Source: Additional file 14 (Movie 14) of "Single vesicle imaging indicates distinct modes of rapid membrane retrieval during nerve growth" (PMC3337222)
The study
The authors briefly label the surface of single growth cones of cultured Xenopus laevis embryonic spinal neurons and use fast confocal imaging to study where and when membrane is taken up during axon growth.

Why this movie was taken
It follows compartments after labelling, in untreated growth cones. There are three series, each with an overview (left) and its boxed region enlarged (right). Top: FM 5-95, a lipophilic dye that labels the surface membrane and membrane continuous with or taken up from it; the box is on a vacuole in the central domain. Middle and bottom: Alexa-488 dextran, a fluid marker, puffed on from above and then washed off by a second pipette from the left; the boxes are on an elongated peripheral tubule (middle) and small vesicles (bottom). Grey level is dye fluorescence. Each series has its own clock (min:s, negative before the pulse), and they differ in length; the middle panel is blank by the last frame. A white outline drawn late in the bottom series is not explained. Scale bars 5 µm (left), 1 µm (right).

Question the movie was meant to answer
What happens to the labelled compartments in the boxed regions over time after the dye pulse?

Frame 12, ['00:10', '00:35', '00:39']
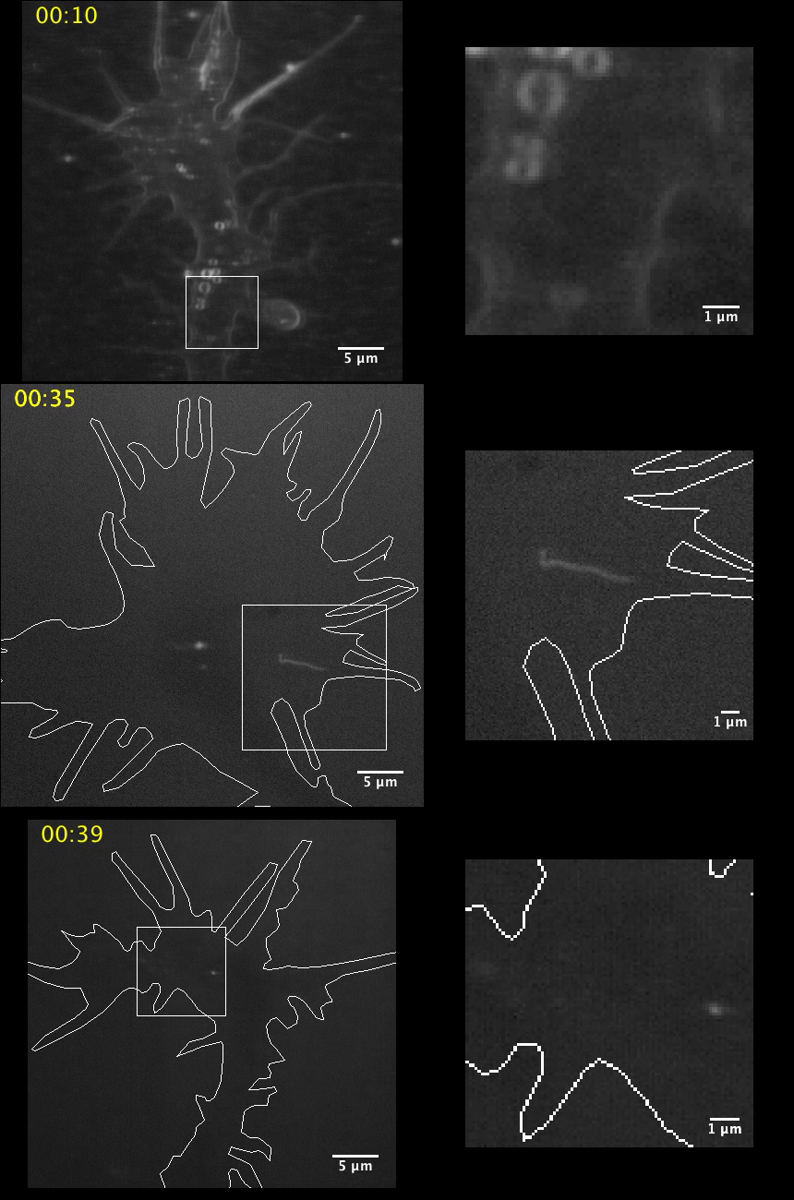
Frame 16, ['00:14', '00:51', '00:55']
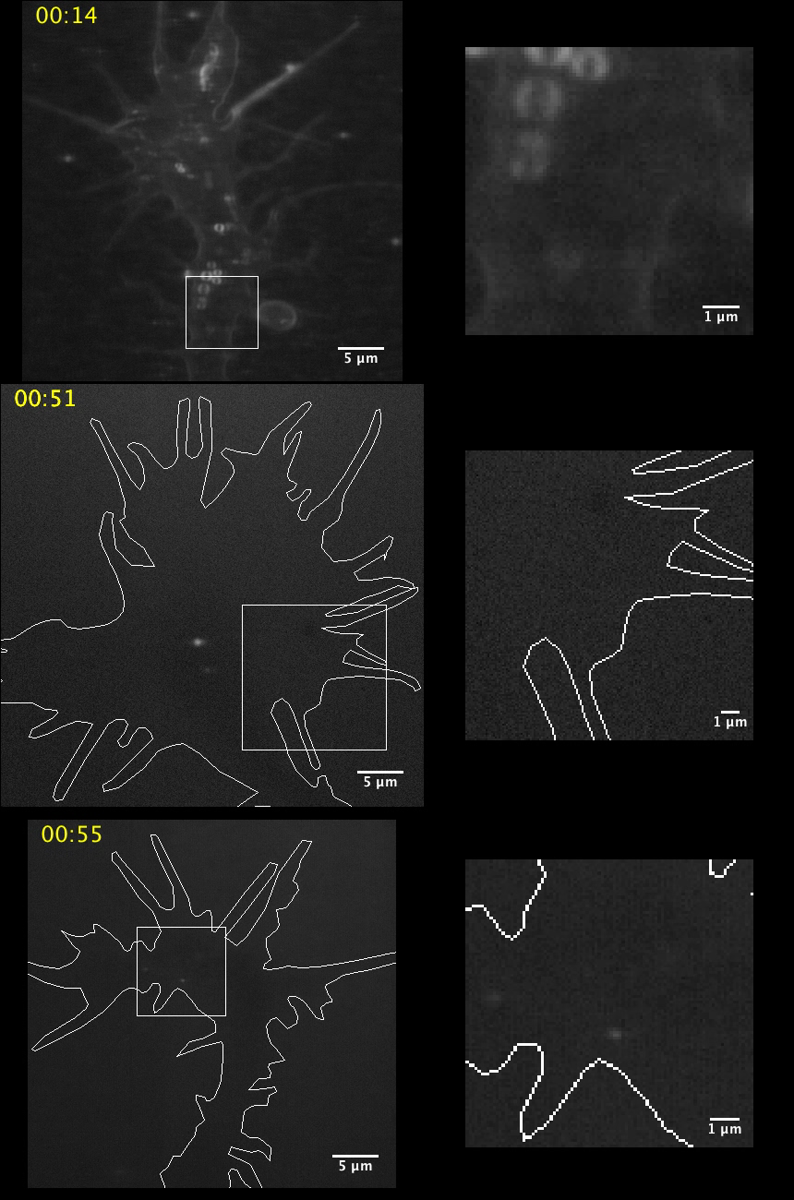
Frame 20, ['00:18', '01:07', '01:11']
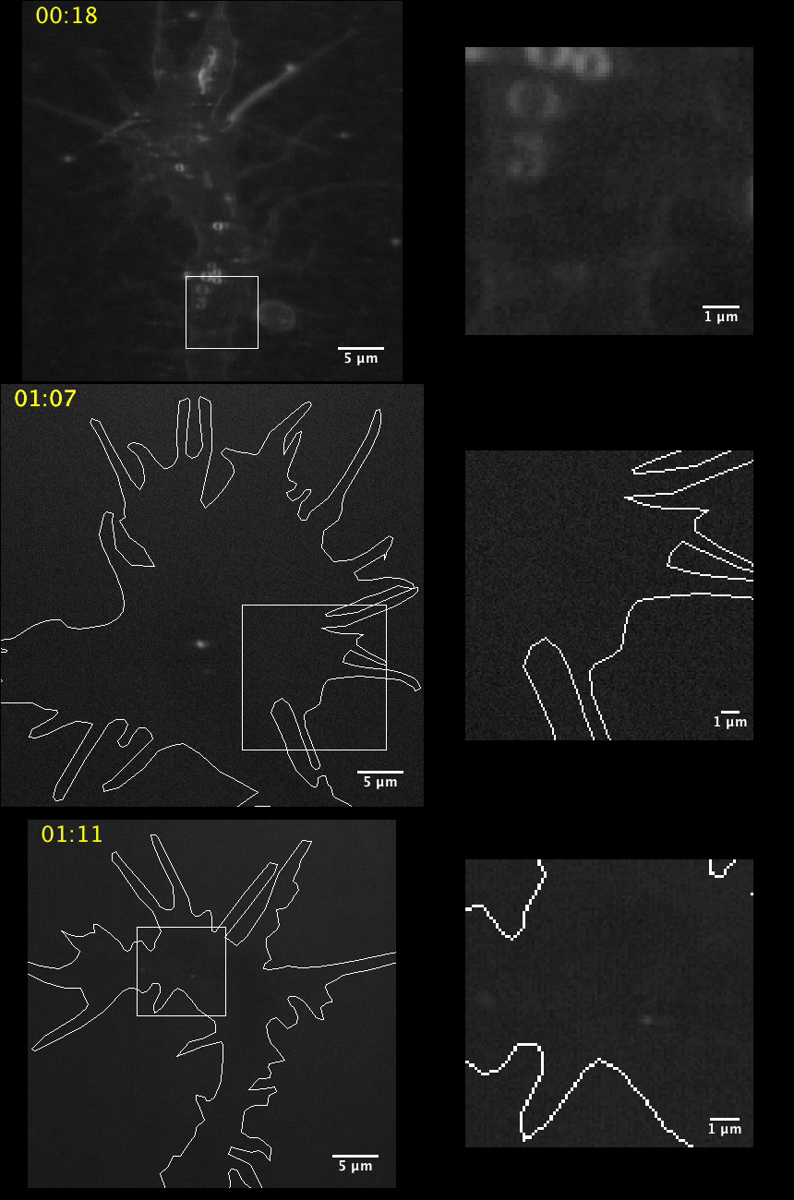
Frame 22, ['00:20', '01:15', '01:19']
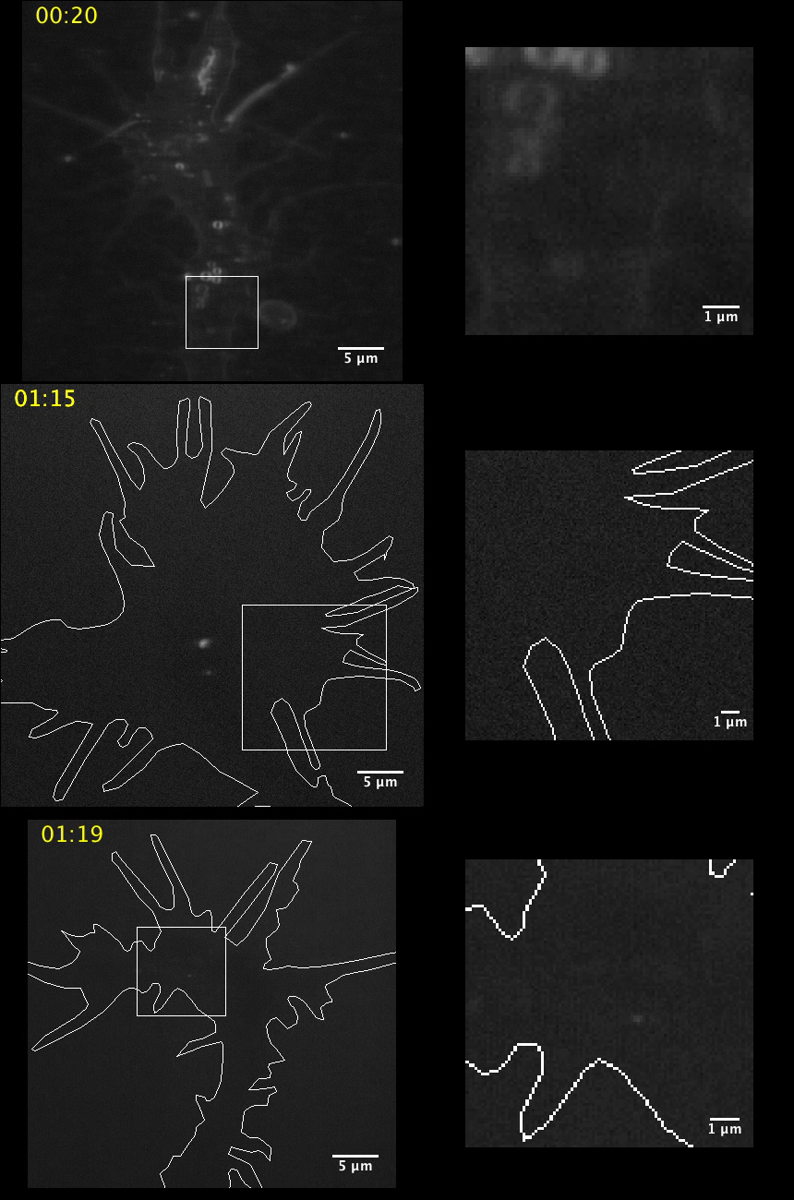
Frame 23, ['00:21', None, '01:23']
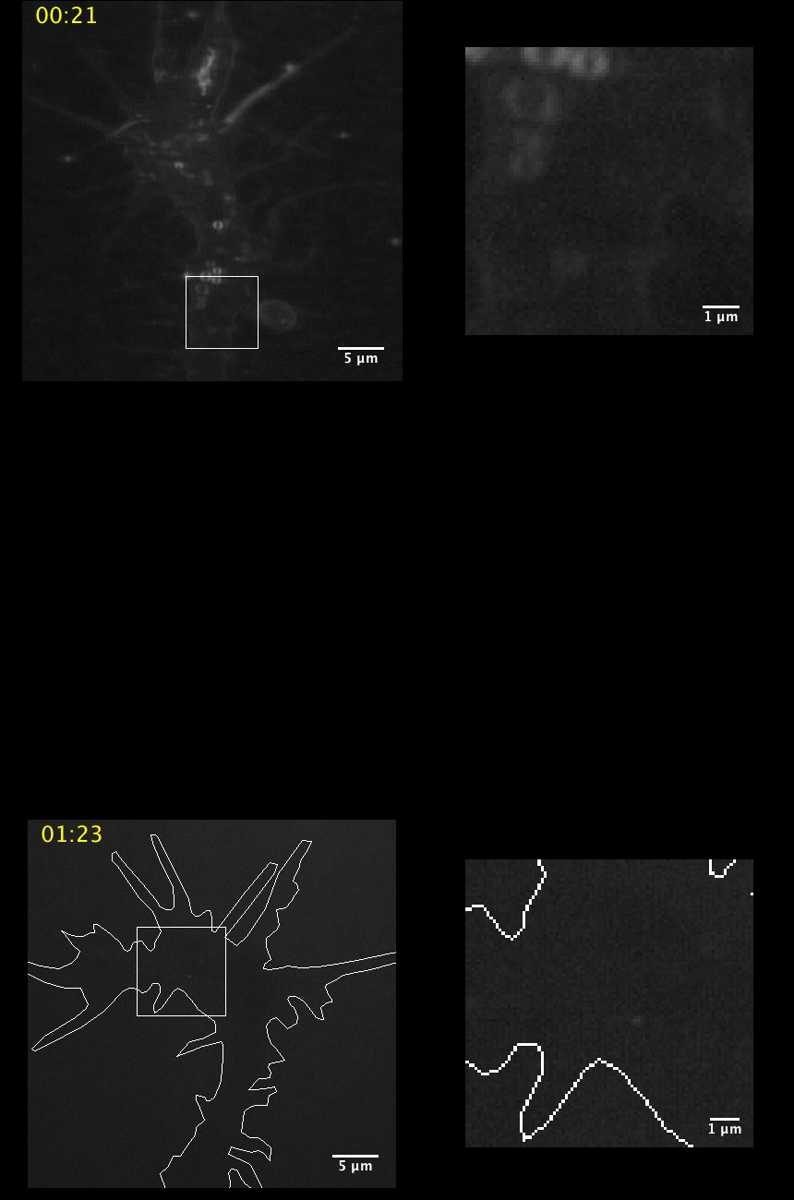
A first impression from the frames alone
The dextran tubule loses its lumen marker along its whole length in one 4 s interval after at least 32 s of retention. The tubule is clear at 00:47, gone at 00:51 and does not return by 01:15. The central puncta stay sharp, so a field-wide focus shift is unlikely, and there is no progressive dimming from one end in these frames. Bleaching or a slow leak should give gradual loss. A sealed endocytic tubule that fuses with the surface deep inside the margin would return fluid and membrane only about half a minute after uptake, a rapid recycling route. Rupture, fission into vesicles too dim to see, or local movement out of the confocal slice remain possible. The cause is inference.

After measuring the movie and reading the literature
Growth-cone tubule empties within four seconds: already published
One dye-filled membrane tube in one nerve growth cone keeps its contents for about half a minute and then drops out of view within four seconds; the drop is real, but the authors already show and discuss this very tube in their Figure 11B, and its cause is untested.

The tests that would decide the cause, a second focal plane, a membrane marker and a surface-fusion reporter, do not exist in this movie. What follows rests on one tubule in one growth cone.

A growth cone takes in membrane partly as long tubules near its filopodia. In the middle series of Movie 14 one such tubule, filled with 10 kDa dextran, drifts inward and vanishes between 00:47 and 00:51. The loss is real. The inset is contrast-stretched at 00:47, so I measured the steady overview. The tubule is about 6 µm long and holds 17-20 grey levels above background through frames 9-15, with at most a 10% decline and no retreat from one end. At 00:51 its path carries 0.32 grey levels against 16.1 before, and a null of 0.05 ± 0.32, so about 94% or more is gone. Small positive residues in frames 16 and 18 mean that a faint remnant cannot be excluded. No spot above 5 sd remains in the box, and the central punctum keeps its brightness, which argues against bleaching or a field focus shift.

Opening to the outside is my preferred cause, at about 50%. A tube open at one end could empty in 4 s if dextran diffuses inside at about 10 µm²/s or faster through a wide mouth; that constant is assumed. Loss along the whole length therefore needs no whole-length fusion. Dilution into an unlabelled organelle, rupture, dim fragments and movement out of the section all remain. Movement gained weight on recheck: a Movie 12 punctum jumps about 12 px and halves in brightness in one 2 s step, and the paper reports occasional fast tubule transport. No released cloud is seen, which decides nothing at this sampling.

The event did not repeat. In Movie 12, none of 23 elongated-object steps shows such a drop, and structures merge and fade slowly. Movies 8 and 13 are too short. Two small vesicles in another growth cone of Movie 14 drop out quickly.

The paper already reports the finding. Figure 11B shows this tubule at 0:19, 0:47, 0:51 and 0:55 and calls it sudden dye unloading. The text proposes exocytic recycling, with dilution by internal fusion as the alternative, and the Discussion places recycling or fusion within one to two minutes. Acinar-cell vacuoles losing tracer by rupture or by surface fusion are the nearest other work opened. What I add is a measure of how complete and abrupt this one loss is. Novelty is essentially nil.

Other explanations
1. Whole tubule leaving the confocal section or moving away (about 17%, raised after the recheck). For: one plane; a Movie 12 punctum jumps about 12 px and halves in brightness in one 2 s step; the paper reports occasional central-tubule transport above 60 µm/min and vacuoles seen in only one of two z-sections. Against: even brightness until the last frame, nothing above 5 sd anywhere in the box, nothing seen elsewhere in the panel, no return by 01:15.
2. Fusion with an unlabelled internal compartment and dilution (about 15%), the authors' own alternative. Needs at least about 16-fold dilution; no enlarging faint compartment is seen.
3. Rupture into the cytosol (about 10%). No local halo, but dye spread through the growth cone would be too dim to detect. Rupture of endocytic vacuoles occurs in acinar cells, though rarely and under toxic stimulation.
4. Fission into vesicles too dim to see (about 6%): no peaks above 5 sd.
5. Bleaching, global focus or display artefact (about 2%): steady punctum, near-flat pre-loss signal, steady overview scaling.

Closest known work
PMC3337222 (source; opened): same tubule, same event, same interpretation. Left as new: only a number for residual signal and pre-loss stability.
PMC6023832 (opened, passages): endocytic vacuoles in pancreatic acinar cells lose fluid tracer by rupture or by fusion with the plasma membrane. Same: loss of fluid tracer with these two causes. Differs: large round vacuoles, another cell type, pathological stimulation; rupture was recognised by a rise in cytosolic signal.
PMC6912536 (abstract opening only): Cdc42/GRAF1 tubular invaginations in T cells; no sudden fluid loss in the part shown.

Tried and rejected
A check used wrong coordinates and measured the drawn outline; discarded. In a check the segmentation after frame 15 caught the outline; a check repeats the test with outlines masked. In a check the Movie 12 loss test flagged a round punctum at ratio 0.02; checks show it probably moved beyond the search radius and dimmed, so it is not counted as emptying. Early Movie 12 frames also gave ratios of 0.30-0.70 for edge and compact objects, some while background dye was still clearing; none was elongated (above 2.5). My first statement that one-end opening empties in about a second was too strong: it depends on an assumed diffusion constant. Slow leak, bleaching, field focus shift, duplicated frames and inset rescaling were rejected as causes. Literature searches found no other paper on sudden fluid loss from growth-cone tubules.

